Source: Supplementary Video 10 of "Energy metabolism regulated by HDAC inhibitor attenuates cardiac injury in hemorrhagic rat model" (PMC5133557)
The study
The authors treat bled rats and hypoxic H9c2 cells (a rat cardiomyoblast line) with histone deacetylase inhibitors, mainly valproic acid (VPA), and examine energy metabolism, mitochondria and the mitochondrial protein MCL-1. Tim50 is an inner-membrane translocase component reported earlier to import one MCL-1 isoform into the mitochondrial matrix.

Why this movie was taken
It is one of a set of live recordings comparing control, MCL-1-silenced and Tim50-silenced cells, each with or without VPA. Here H9c2 cells were transfected with Tim50 siRNA, subjected to hypoxic injury (cobalt chloride in the paper's hypoxia model) and treated with VPA. Green is the mitochondrial signal; the dye is not named in the text available. Single panel, DeltaVision microscope, channel label W=523. The printed clock runs from 0 to about 9 h over 55 frames, so about 10 min apart. Scale bar 25 µm.

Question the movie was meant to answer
In Tim50-silenced cells under hypoxic injury with VPA, what happens over time to the mitochondria and to the cells, if anything?

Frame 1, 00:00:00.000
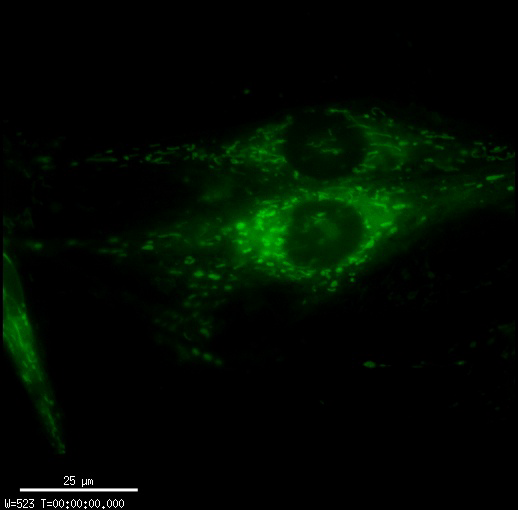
These H9c2 cardiomyoblasts depend on a mitochondrial network that fuses, divides and travels along microtubules, and that must import nearly all its proteins from the cytosol. Tim50 is the TIM23 complex receptor that passes presequence-bearing proteins toward the matrix. In other work, the matrix isoform of MCL-1 supports cristae, respiration and fusion, while the outer-membrane form blocks apoptosis. Cobalt chloride mimics hypoxia largely by stabilising HIF-1α, and it adds oxidative stress. The movie asks whether VPA can still preserve mitochondria when Tim50, and probably MCL-1 import with it, is reduced.

At the start the cells are still spread and spindle-shaped, with large, smooth oval nuclei and mitochondria reaching far into their processes, so none looks apoptotic. Their networks are already broken into separate pieces, to different degrees. The upper central cell keeps slender rods and some threads, whereas its neighbour holds mostly short, thick rods and dots, with a few small rings, crowded beside the nucleus. This suggests fission outpacing fusion, perhaps with swelling. The diffuse signal around that nucleus could be dye leaking from depolarised mitochondria, or simply out-of-focus mitochondria in thicker cytoplasm. One frame cannot separate the effects of silencing, hypoxia and VPA.

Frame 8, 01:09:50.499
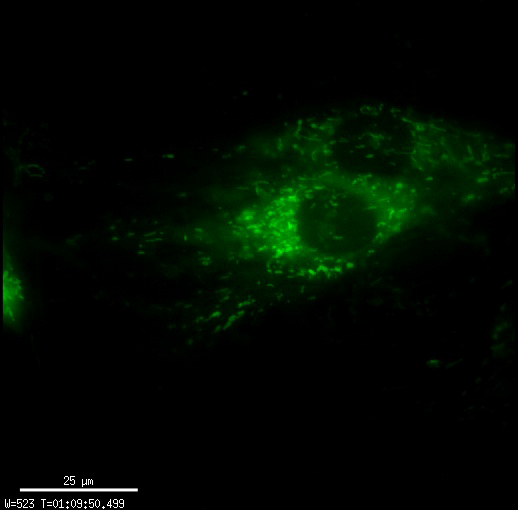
The cells are still mobile and remodelling their mitochondria, which takes ATP and an intact cytoskeleton, so this interval shows no energetic collapse. The upper cell's nucleus glides about 10 µm past its neighbour while mitochondria thin out in the process behind it, probably because the cell body is migrating and drawing organelles along.

In the neighbour, the mitochondria stay separate but now look more like slender short rods than thick dots, packed beside the nucleus and lined up in the lower process, probably along microtubules. This weakens the swelling idea, though focus contributes. The perinuclear haze rises and falls with sharpness, so out-of-focus mitochondria explain much of it better than progressive dye leakage does.

The spindle cell at the edge of the field holds its long process for about an hour, then withdraws it within ten minutes, leaving a compact, bright margin. Such fast recoil suggests adhesion release under actomyosin tension; migration, mitotic rounding or early death could each cause it. Both visible nuclei remain smooth.

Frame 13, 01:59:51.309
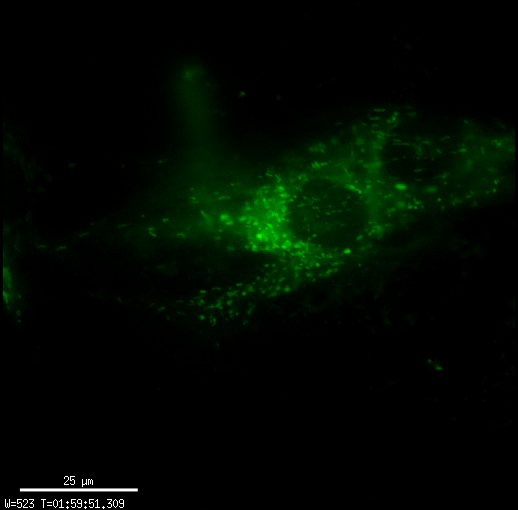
Both cells are still alive and mobile, but only the neighbour's mitochondria are clearly becoming shorter. The upper cell's nucleus advances about another 11 µm, leaving its trailing process nearly empty of mitochondria, which supports migration with organelles drawn along. Fine threads several micrometres long still cross its nucleus, so fusion seems to keep pace with fission better there. In the neighbour's lower process, aligned rods give way to smaller dots, while more mitochondria fill the cytoplasm between that process and the nucleus. Pieces longer than 4 µm fall from about one in six in the first 40 min to about one in twelve over the past hour, at similar sharpness. Fission therefore probably outpaces fusion in this cell, although rods tilting out of focus could contribute. Reduced import through Tim50 or cobalt stress could be responsible; this recording alone can assign neither.

The edge cell's bright margin thins and resolves into separate mitochondria, which favours migration or respreading over death. A diffuse column with a brighter tip appears within ten minutes and stays put, probably a cell process lifted above the focal plane. Both nuclei stay smooth and oval, with no sign of apoptosis.

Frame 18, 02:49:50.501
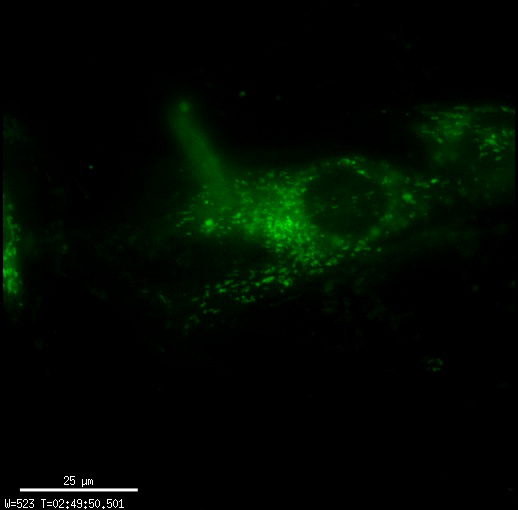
The two cells are separating by active migration, so cytoskeletal force and energy supply are still adequate after nearly three hours. The upper cell pulls clear of its neighbour and its nucleus has mostly left the view. The neighbour's nucleus advances about 4-5 µm the same way, while the long process behind it loses its far mitochondria, probably by retraction or transport toward the cell body.

The mitochondria of the two cells now differ clearly. The upper cell keeps threads of up to about 7 µm over its nucleus as it leaves, whereas the neighbour holds mostly dots and short rods. Shortening in the neighbour has levelled off, with aligned short rods in its lower process and few pieces longer than 4 µm, so fission and fusion may be near a fragmented steady state there. The two cells share one dish and medium, so the difference probably reflects uneven silencing or stress.

The diffuse column's base travels with the neighbour, and its tip draws in about 7 µm during the last ten minutes. This supports a raised, retracting process of that cell rather than something fixed in place. The neighbour's nucleus stays smooth, with no blebbing.

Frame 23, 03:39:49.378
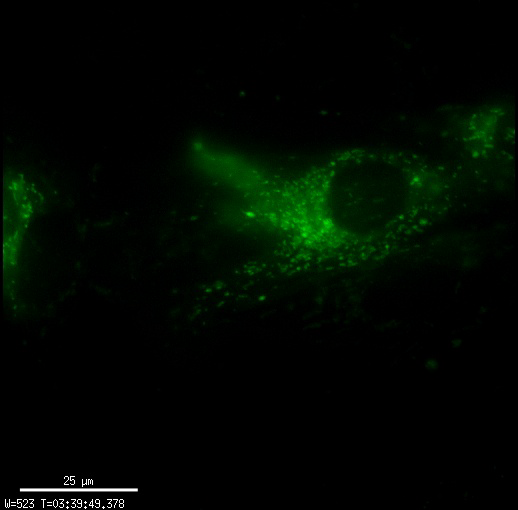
The neighbour keeps migrating while its mitochondria stay fragmented. Its nucleus advances about 5 µm and rounds slightly, still smooth. Aligned short rods show in its lower process until about 3 h 10 min and then look more like separate dots, but pieces longer than 4 µm stay equally rare throughout. This fits fluctuation around a fragmented steady state better than advancing fission, and cannot be assigned to Tim50 loss.

The raised process swings rearward, away from the direction of travel, shortens from roughly 20 to 15 µm and thickens. Its tip lags while the cell body moves on, as expected if it trails behind while its contents are drawn into the body.

The upper cell withdraws further but still carries threads of roughly 10 µm, leaving scattered mitochondria along the line it travelled. One rounded mitochondrion far along that track holds its place within about 2 µm from 2 h 40 min to 3 h 30 min, long after the process around it emptied, then is no longer seen as another cell's faint margin reaches it. At the opposite edge the bright cell comes back into view, and beside it this more faintly labelled cell spreads towards the neighbour. No cell visibly blebs or collapses.

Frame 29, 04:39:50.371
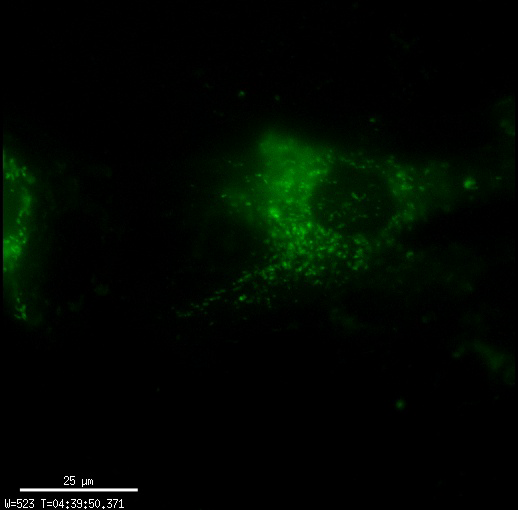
The neighbour has stopped advancing and is drawing in its raised process. Its nucleus holds position until about 3 h 50 min, then drifts back some 3-4 µm, while the process tip retracts about 15 µm towards it, leaving a short, broad stump. Opposing contraction between nucleus and process, with weaker forward traction, could produce both movements. The added haze beside the nucleus is probably mitochondria in this thickened, out-of-focus cytoplasm, though partial dye release cannot be excluded.

The mitochondria remain small and separate, but again do not deteriorate steadily. Fine, aligned rods reappear in the lower process, and short rods lie over the nucleus. This weakens the case for advancing fission at 3 h 40 min and fits a fragmented steady state, still not attributable to Tim50 loss.

The upper cell has almost left view, and another cell's blurred margin enters farther along. The neighbour's nucleus stays smooth and its lower process extended, so local retraction explains this better than apoptotic collapse.

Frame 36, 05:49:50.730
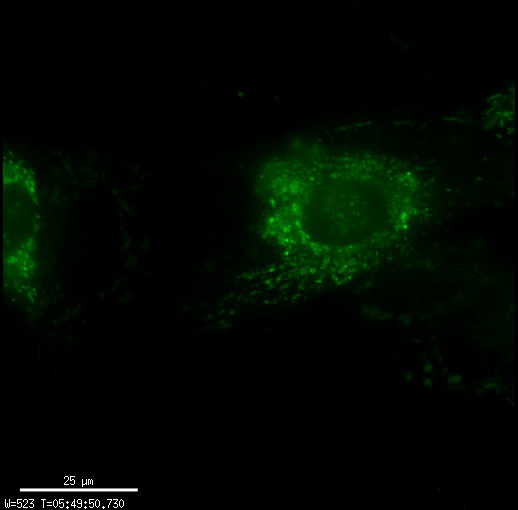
The neighbour is becoming more compact, gathering its mitochondria around the nucleus. By about 5 h 20 min its raised stump has largely merged into the cell body, and mitochondria surround the nucleus. The opposite extension loses most of its mitochondria. The lower process thins but keeps its far mitochondria close to where they were, with aligned short rods, so the rear stays attached. Weakening adhesion elsewhere with continued contraction could explain this; stress-driven perinuclear transport is another possibility.

A new sign is diffuse signal over the previously dark nucleus, which about doubles after 5 h. Mitochondria above or below it in a thickening cell could cause this, but so could dye released from depolarising mitochondria. The separate dots and rods remain distinct and the nucleus smooth, so general depolarisation or apoptosis is not established.

A fine process past this cell refills with thread-like mitochondria up to about 8 µm long, and the body behind it moves back into view. It lies where the upper cell trailed its mitochondria as it left, so this is probably the upper cell reversing rather than a new one. Its threads keep fragmentation uneven, perhaps reflecting variable silencing or stress. The cell at the opposite edge remains spread.

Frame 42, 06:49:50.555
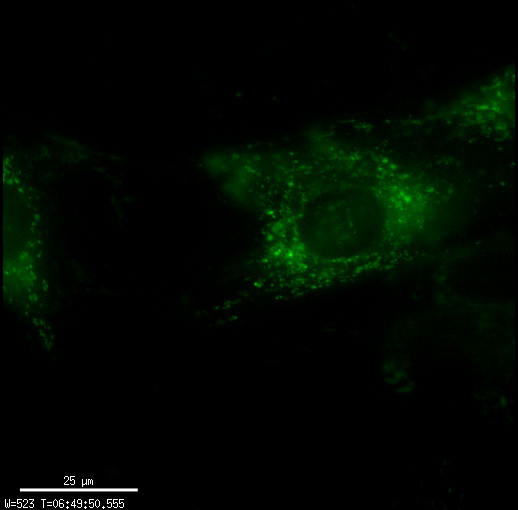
The neighbour is spreading again, so its earlier compaction was a reversible shape change rather than the start of collapse. From about 6 h 10 min it pushes out a broad protrusion near the old stump, reaching roughly 11 µm farther by now and drawing mitochondria in. Its lower process keeps its tip in place but loses many mitochondria, probably as cytoplasm and organelles shift toward the cell body and new protrusion. This needs working actin and adhesion, arguing against energetic collapse.

The mitochondria remain mostly dots, with aligned short rods along the lower margin and a thread of about 4 µm over the nucleus. Haze over the smooth nucleus has not built up further, favouring out-of-focus mitochondria over progressive dye release, although mild depolarisation remains possible.

The cell behind the fine process advances into view, but its long threads now appear as shorter pieces; fission or refocusing could explain this, so its earlier contrast with the neighbour weakens. The opposite edge cell extends a mitochondria-bearing process.

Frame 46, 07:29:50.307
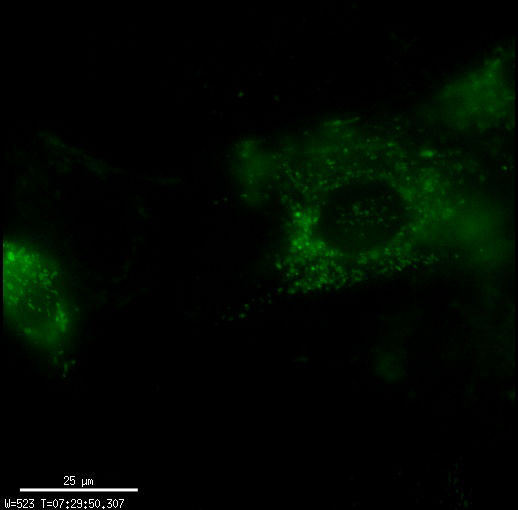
The edge cell contracts abruptly: its long margin persists until about 7 h 20 min, then within ten minutes its upper end pulls back about 15 µm, leaving a compact, bright body. That speed suggests lost adhesion under actomyosin tension; mitotic rounding or early death remains possible. It still contains separate dots and short rods, so its brightness probably reflects mitochondria packed into thicker cytoplasm.

The neighbour shifts its nucleus about 4 µm away from this cell and withdraws the lobe facing it by about 7 µm, so the recent spreading there did not last. Cytoplasm builds up ahead of the nucleus as a diffuse, out-of-focus mass, consistent with renewed migration. The haze over its smooth nucleus has largely cleared, back to the level before the cell compacted, which argues against my earlier concern about progressive dye release.

Its mitochondria are mostly dots and short rods of about the same length as at 6 h 50 min, including over the nucleus, so renewed fission is not evident. A thread of about 7 µm along the upper margin probably lies in the returning upper cell's process.

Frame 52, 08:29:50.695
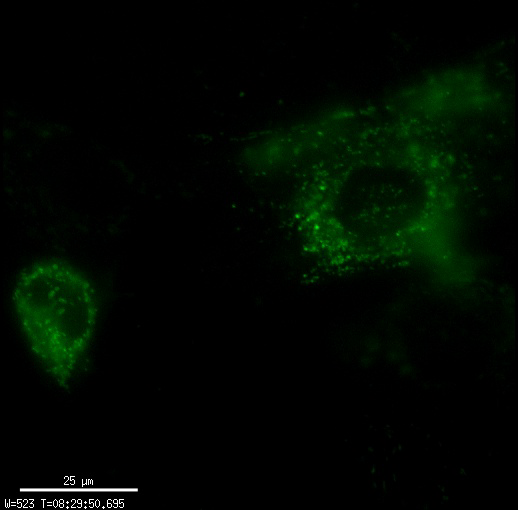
The edge cell stays contracted but does not divide or break up. It moves fully into view as a teardrop about 17 by 27 µm, tapering to a tail. A dark, nucleus-sized area keeps excluding mitochondria, so the mitotic rounding I considered now looks unlikely. By 8 h 30 min dots divide that area in two, probably mitochondria crossing one nucleus, though a lobed nucleus or two nuclei are possible. Its mitochondria are mostly separate dots that still retain signal, and no blebbing is visible. Lost adhesion or migration fits, but without respreading, early injury remains possible.

The neighbour keeps migrating, its nucleus advancing about 5 µm. The mitochondria-bearing end of its lower process withdraws roughly 14 µm between about 7 h 40 and 7 h 50 min, consistent with rear detachment under actomyosin tension. Ahead, the out-of-focus mass reshapes into a broad protrusion. Its mitochondria remain mostly dots, with aligned short rods along the lower margin, so fragmentation persists without evident loss of signal or nuclear damage.

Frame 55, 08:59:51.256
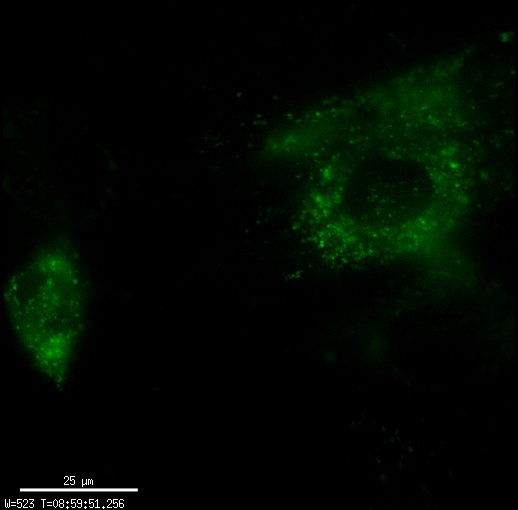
Nine hours in, the neighbour is still migrating at an undiminished pace. Its nucleus moves about 3 µm in the last half hour and stays smooth. The aligned rods along the lower margin are replaced by crowded dots around the nucleus. A small mitochondrial cluster at the rear tip reaches outward by a few micrometres while the nucleus moves the other way, so it probably sits in a short process extending again rather than being left behind. Thick, out-of-focus cytoplasm, probably the body of the returning upper cell, slides about 5 µm over the neighbour's upper side, and dots come into focus where the two overlap.

The edge cell does not respread, although it lengthens from about 27 to 31 µm. Its dark area forms a curved band around mitochondria at about 8 h 40 min, so an indented nucleus now seems likelier than my earlier idea of dots crossing one nucleus. By 9 h dots and haze cover most of it; thickening or refocusing could explain this, but early depolarisation remains possible.

Overall, these cells end with fragmented, still-labelled mitochondria and no clear death. This recording alone cannot show whether VPA protects them or Tim50 loss limits that protection.

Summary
H9c2 cells continually fuse, divide and transport mitochondria while actomyosin and adhesion reshape the cell. Tim50 helps import the proteins these organelles need. At 0 h the networks are already fragmented: the upper cell keeps rods and threads, and its neighbour has thicker short rods, dots and a few rings. The neighbour's mitochondria shorten over the first two hours and then stay as dots and short rods to 9 h. The upper cell keeps threads of 7-10 µm while it migrates nearly out of view (about 2 h 50 min to 4 h 40 min), and probably returns after 5 h 20 min. The neighbour absorbs a raised process (about 3 h 40 min to 5 h 20 min), compacts (5 h 50 min), briefly respreads (6 h 50 min) and detaches its rear (about 7 h 40 min), and is still moving at 9 h with a smooth nucleus. The edge cell contracts within ten minutes after 7 h 20 min and does not respread. Sustained movement argues against general energetic collapse, and no cell clearly dies.

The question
Partly answered. The neighbour's pieces longer than 4 µm fall from about 18% in the first 40 min to 8% by 2 h, at similar sharpness, and stay near 10% without a connected network returning. In the companion recordings, cells with non-targeting siRNA also become punctate without VPA (12% to 4%) but keep threads with VPA (16% throughout). The Tim50-silenced neighbour with VPA thus behaves more like the untreated control, as expected if VPA needs Tim50 to preserve mitochondria. Three things limit this: the upper cell in the same dish keeps its threads; Tim50-silenced cells without VPA keep rods, though dim and blurred; and each recording holds only a few cells. The followed cell survives, and the edge cell's contraction (7 h 30 min to 9 h) leaves early injury possible. In other human cells TIMM50 depletion lowers membrane potential and speeds cytochrome c release (PMC8346121). Potential cannot be read here: the dye is unnamed, thick cytoplasm also blurs, and bright mitochondria dim in the control recordings too. The haze over the nucleus rose after 5 h but cleared by 7 h 30 min.

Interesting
1. Neighbouring cells in one dish differ: one loses its longer mitochondria within about two hours, while the other keeps threads for hours. Uneven Tim50 silencing is a natural guess, but cell cycle, stress or thickness could also explain it. I am fairly sure of the difference, not of its cause. Staining each filmed cell for Tim50 afterwards, with a matrix marker and DRP1 inhibition, would test it.

2. One rounded mitochondrion stays in place along the departed upper cell's track from about 2 h 40 min to 3 h 30 min. It could lie in a thin retraction fibre or, as in mitocytosis, be discarded in a migrasome; migrasomes are reported in H9c2 cells under chronic hypoxia (PMC12270779). I am fairly sure that it stayed but not of its disposal. A membrane label, a tetraspanin-4 marker and a potential dye would distinguish these.

3. Mitochondria crowd a curved, apparently indented nuclear area in the contracted edge cell (about 8 h 40 min). Contractile deformation, a lobed nucleus or early injury could explain this; confidence is low. DNA and lamin labels, a caspase reporter and myosin inhibition would help.

